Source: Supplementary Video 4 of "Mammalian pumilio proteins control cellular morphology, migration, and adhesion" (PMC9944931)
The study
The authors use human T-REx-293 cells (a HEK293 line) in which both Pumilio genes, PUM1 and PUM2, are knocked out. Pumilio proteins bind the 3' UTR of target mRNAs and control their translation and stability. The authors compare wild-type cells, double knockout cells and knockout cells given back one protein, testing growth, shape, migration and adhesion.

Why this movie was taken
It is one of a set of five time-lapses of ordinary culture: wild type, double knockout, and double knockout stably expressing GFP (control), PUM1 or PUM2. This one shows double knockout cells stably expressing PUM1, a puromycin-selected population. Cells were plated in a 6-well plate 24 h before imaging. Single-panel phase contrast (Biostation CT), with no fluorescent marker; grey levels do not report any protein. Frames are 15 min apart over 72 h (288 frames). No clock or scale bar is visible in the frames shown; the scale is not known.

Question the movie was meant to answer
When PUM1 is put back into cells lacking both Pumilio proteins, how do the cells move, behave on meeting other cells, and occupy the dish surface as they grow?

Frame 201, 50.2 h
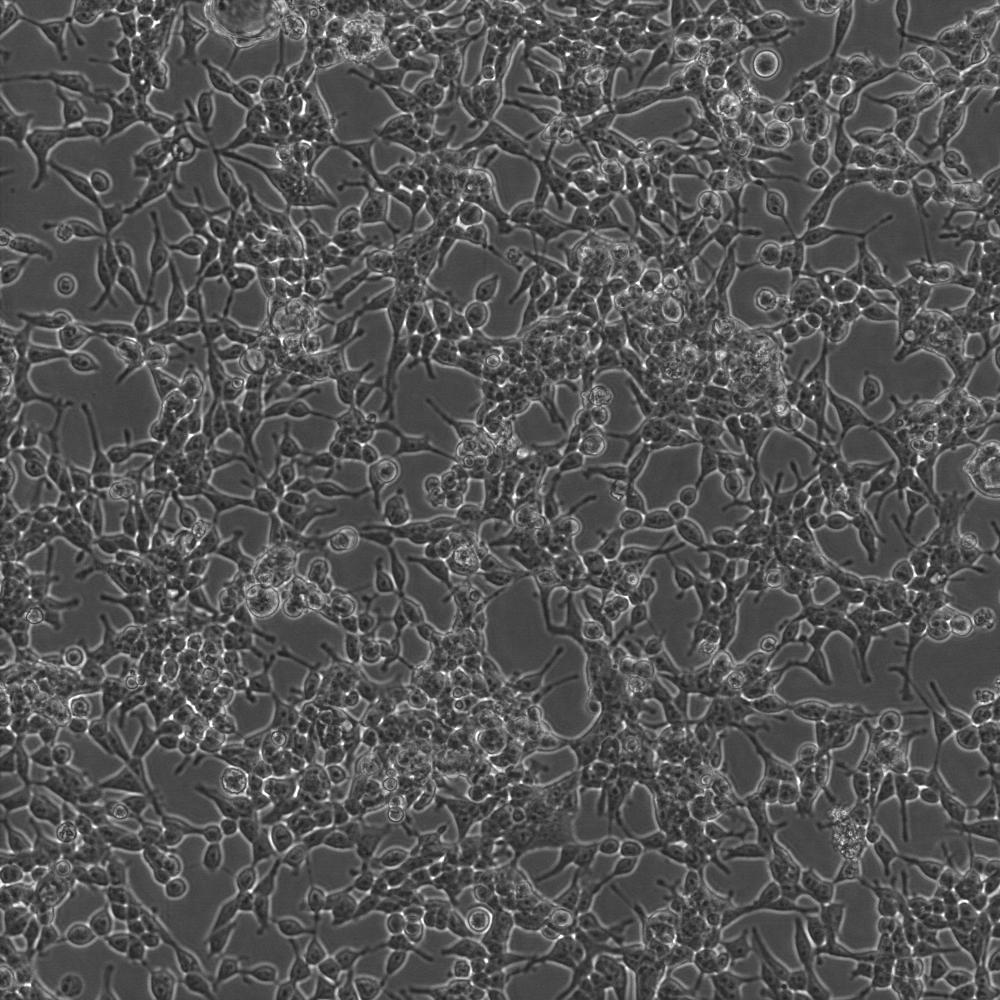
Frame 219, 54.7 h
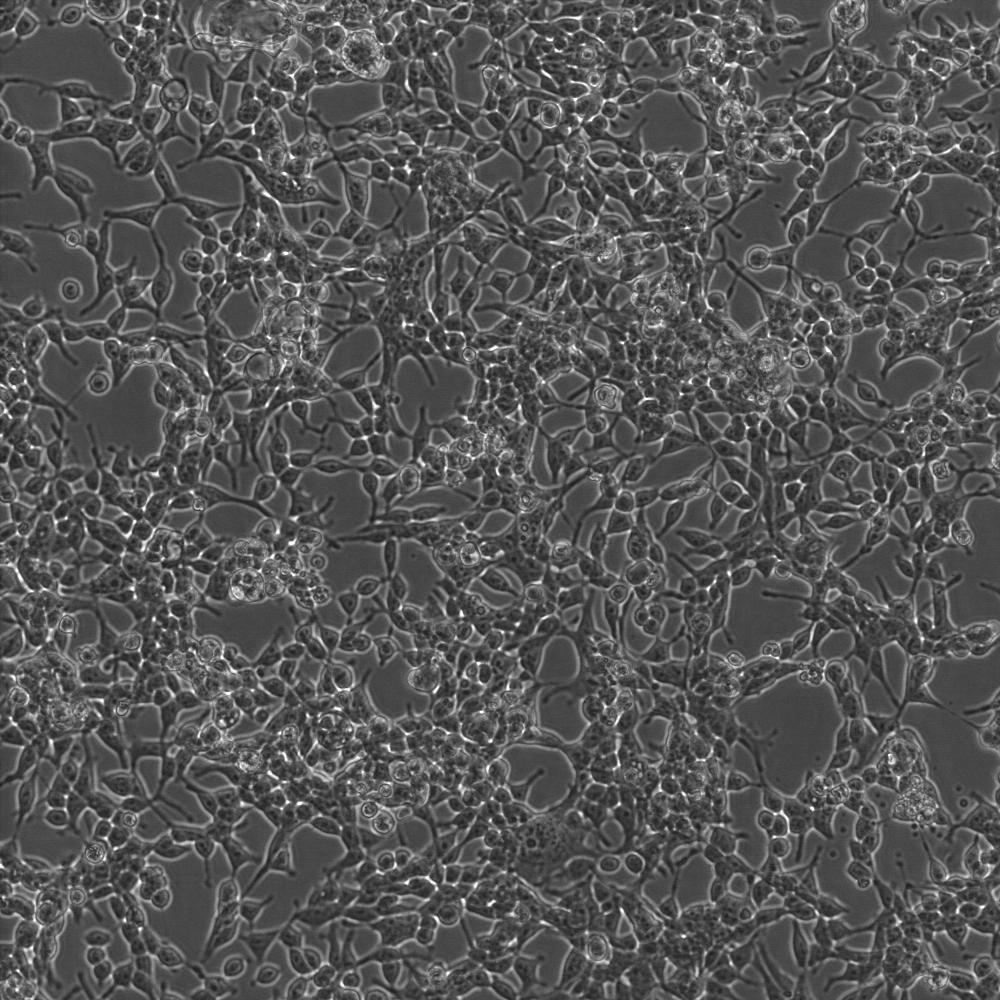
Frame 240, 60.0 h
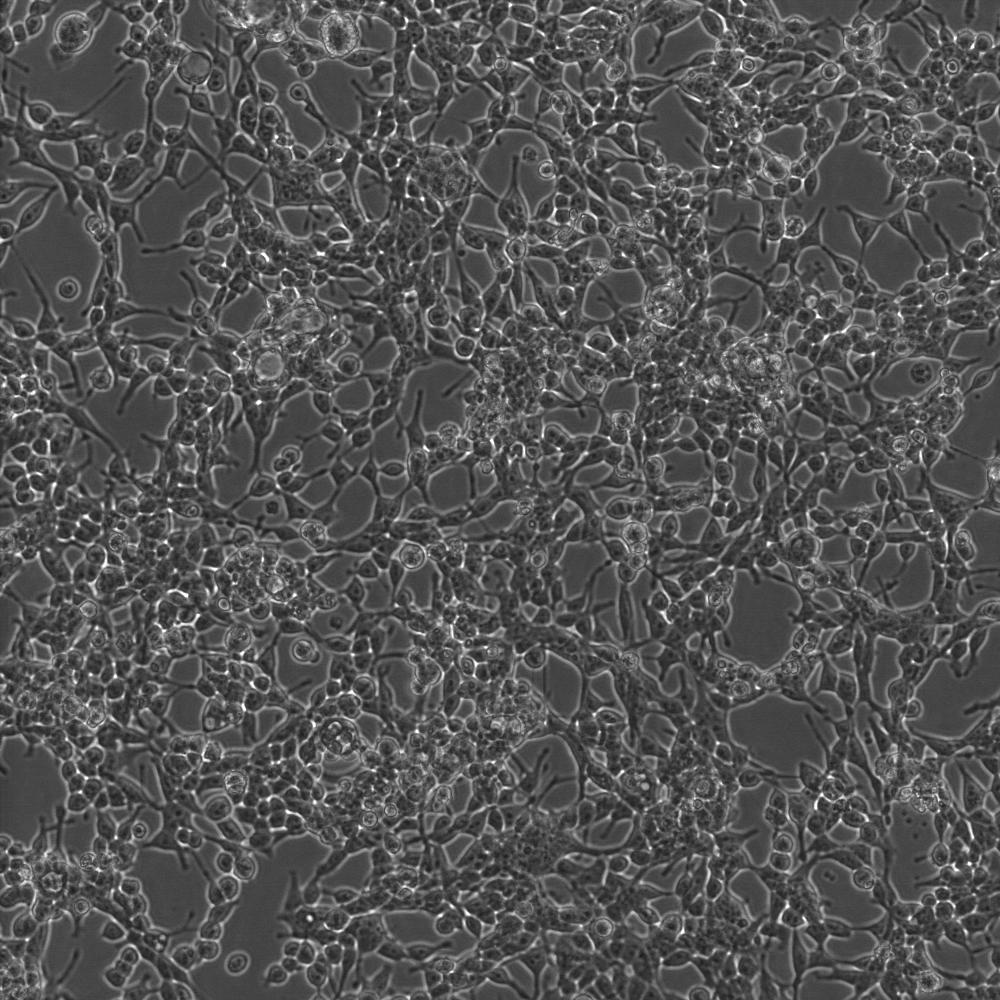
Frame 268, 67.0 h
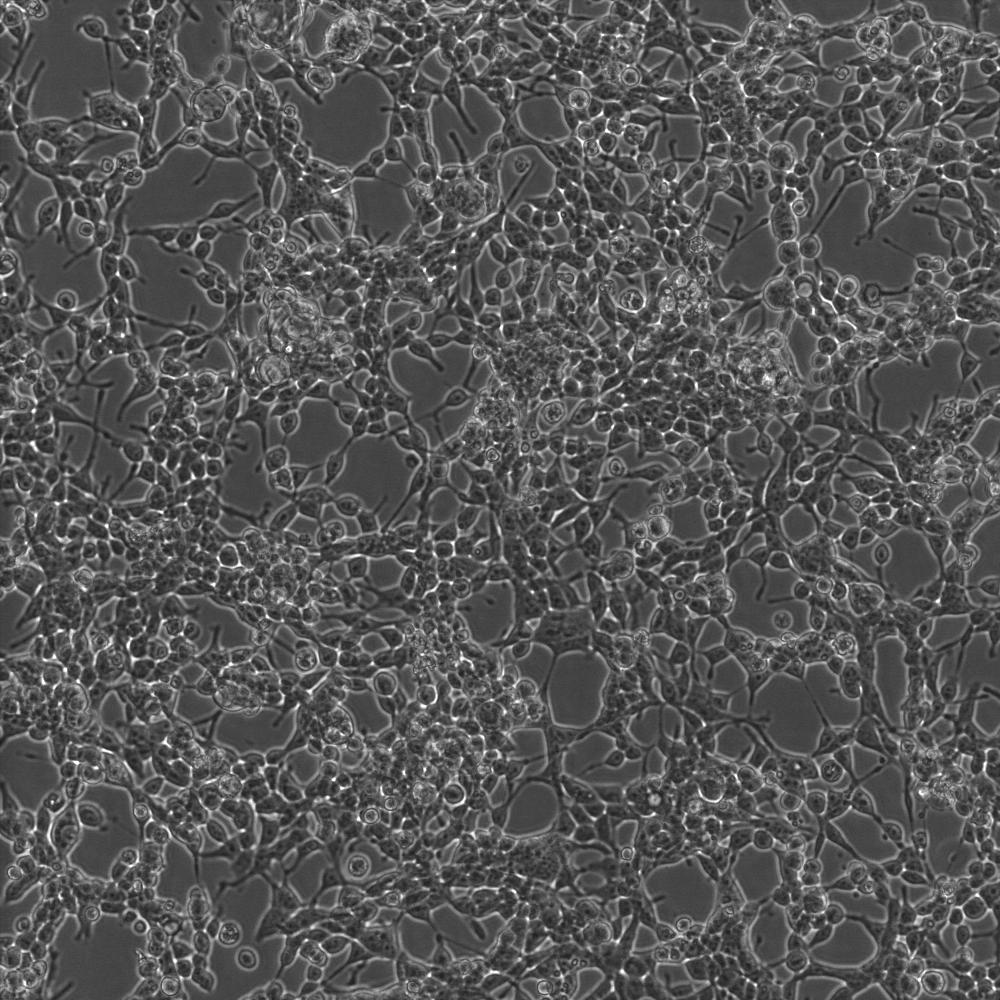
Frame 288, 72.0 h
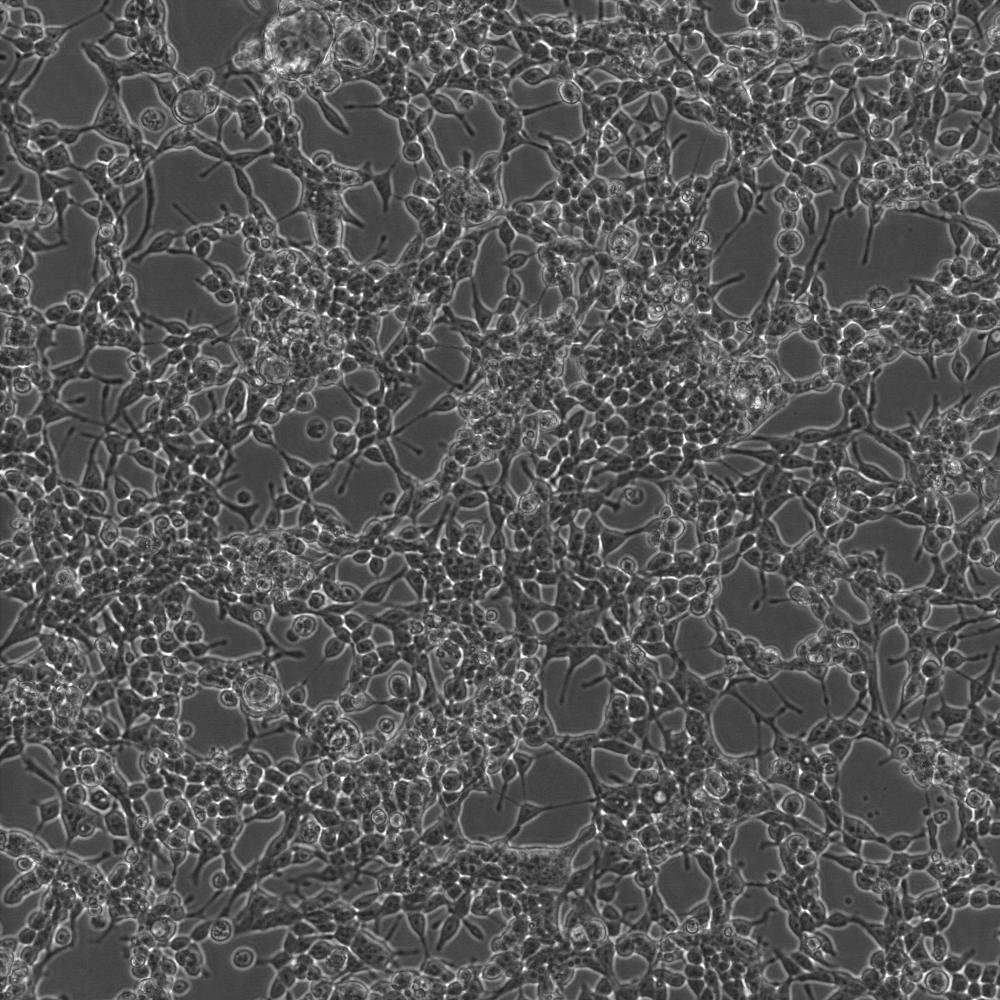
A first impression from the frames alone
Cover levels off near nine-tenths while bare surface keeps turning over. Frames: openings close in one place (under the piled clump at left by about 57 h) while others open (lower left, upper right, lower right). Notes estimate that about half of the bare surface is occupied within 2.5 h and a similar area is exposed. The layer is therefore in a dynamic steady state, not stalled. Inference: inward crawling and contractile retraction balance, and added cells pack or pile. Contact inhibition of growth alone would predict quiet gaps. One field, halos included in cover.

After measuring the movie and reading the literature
Cell cover stalls while gaps keep moving
In the one available movie of PUM1-rescued cells the bare dish area stops shrinking at about 11% for the last 18 hours, although about 44% of that bare surface is covered, and an equal area newly exposed, every 2.5 hours as cells crawl in, pull back, round up and break bridges.

Cells lacking both Pumilio proteins clump and leave large holes. This movie shows what happens when PUM1 is returned. The first reader noticed that cover stops rising near nine-tenths while holes keep moving.

What cannot be tested comes first: there is one PUM1 field, no nuclear label and no force measurement. The plateau is therefore 1 of 1 field, and its cause is open.

Within that field the observation holds. Bare dish fell to about 11% by frame 211-217 and stayed there for 18 hours (10.9±0.4%, then 11.2±0.4%). Only the total stands still. In 2.5 hours 44% of bare surface was covered and as much exposed, or a third each way ignoring a thin rim. Four masks agree, and a registered frame-to-frame control rules out drift and focus.

How gaps open was checked on the largest opening in each of 12 successive windows. In 12 of 12, living neighbours retracted, moved or rounded, or a bridge thinned or left; in none was death evidently the main cause, by unblinded reading. In at least two, a bridging cell rounded up and divided, so division continues and itself exposes surface. Three quarters of newly bare area extends an existing gap. Actomyosin tension is inferred from shape only.

The controls narrow the claim. All five movies exchange surface while growing, so turnover is not special to PUM1. Opening did not increase at the plateau; closing slowed until it met opening. WT edges are at least as lively yet its gaps close to 0.3%. Other lines also pause, for 7-10 hours within 1.5-2 points, against 19 in PUM1. PUM2 is near balance at its last frames. Quadrants of the PUM1 field differ, and the printed final PUM1 image looks fuller. These weigh against a fixed ceiling.

The reader's idea that added cells pack or pile is not supported: crude body counts level off and piled area does not steadily rise, though counting fails inside piles. Slower growth with continued motion is about as likely as a mechanical limit; visible divisions exclude a complete stop.

The paper plots gap size up to 80% confluency and says rescues take longer to reach maximum confluency. I found no plateau or turnover in its text or the figures viewed, but the picture of Supplementary Fig. 3 could not be opened. The nearest paper opened models holes that close or persist in confluent sheets. What remains is a modest measured case: balanced gap exchange at a fixed bare fraction in one culture.

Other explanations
1. Growth slowing with motility continuing. FOR: body count levels with cover. AGAINST: at least 2 divisions in 12 sampled windows; Fig. 1C whole-well counts keep rising to about 90 h. Rate of division not measured. About 35%.
2. One-field sampling, pause, or cells moving out of view. FOR: single field; quadrants differ; other lines pause 7-10 h; Fig. 4A final PUM1 crop looks fuller. AGAINST: 19 h duration. About 25%.
3. Segmentation, focus or drift. AGAINST: four masks, registration, lag-1 core control, and the same tool sees WT close. Under 3%.
4. Death or detachment opens gaps. FOR: some refractile cells and a loose cell in a gap. AGAINST: 0 of 12 as evident main cause; field-wide count not made. About 5%.
5. Contact inhibition with quiet gaps: contradicted in this field by the turnover.

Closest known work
Nearest opened: PMC13469578 (passages), a model of spontaneous holes in monolayers that close or persist with friction and activity; it summarises MDCK holes on soft gels and cites Lv et al. (Nat Phys 2024), holes in epithelioid tissues by dewetting. Same: holes open, close or persist. Differs: holes nucleate in confluent sheets. Lv et al. was not found or read and may be closer.
PMC9944931 (source, opened): same cells, gap size; no turnover reported in what I could see.
PMC13404738 (opened, passages): growth-driven closure of a made gap; no reopening balance.
PMC11908352 (title and abstract only): active wetting and fluidity.
Left as new: the measured balance of opening and closing at about 11% bare in one filling HEK-type culture.

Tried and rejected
Drift or focus as source of turnover. Threshold dependence. Piles absorbing cells: no sustained rise. Blob counting: also marks some gaps, misses piled cells; weak evidence only. Coarsening: gap number 77, 67, 78, 69, 72, 64 and mean size 1413 to 1680 px, at most slight. Death as cause: 0 of 12 sampled openings. Division rate: not countable in the monolayer crop, though single divisions are visible in a check. Eight literature searches found nothing closer.

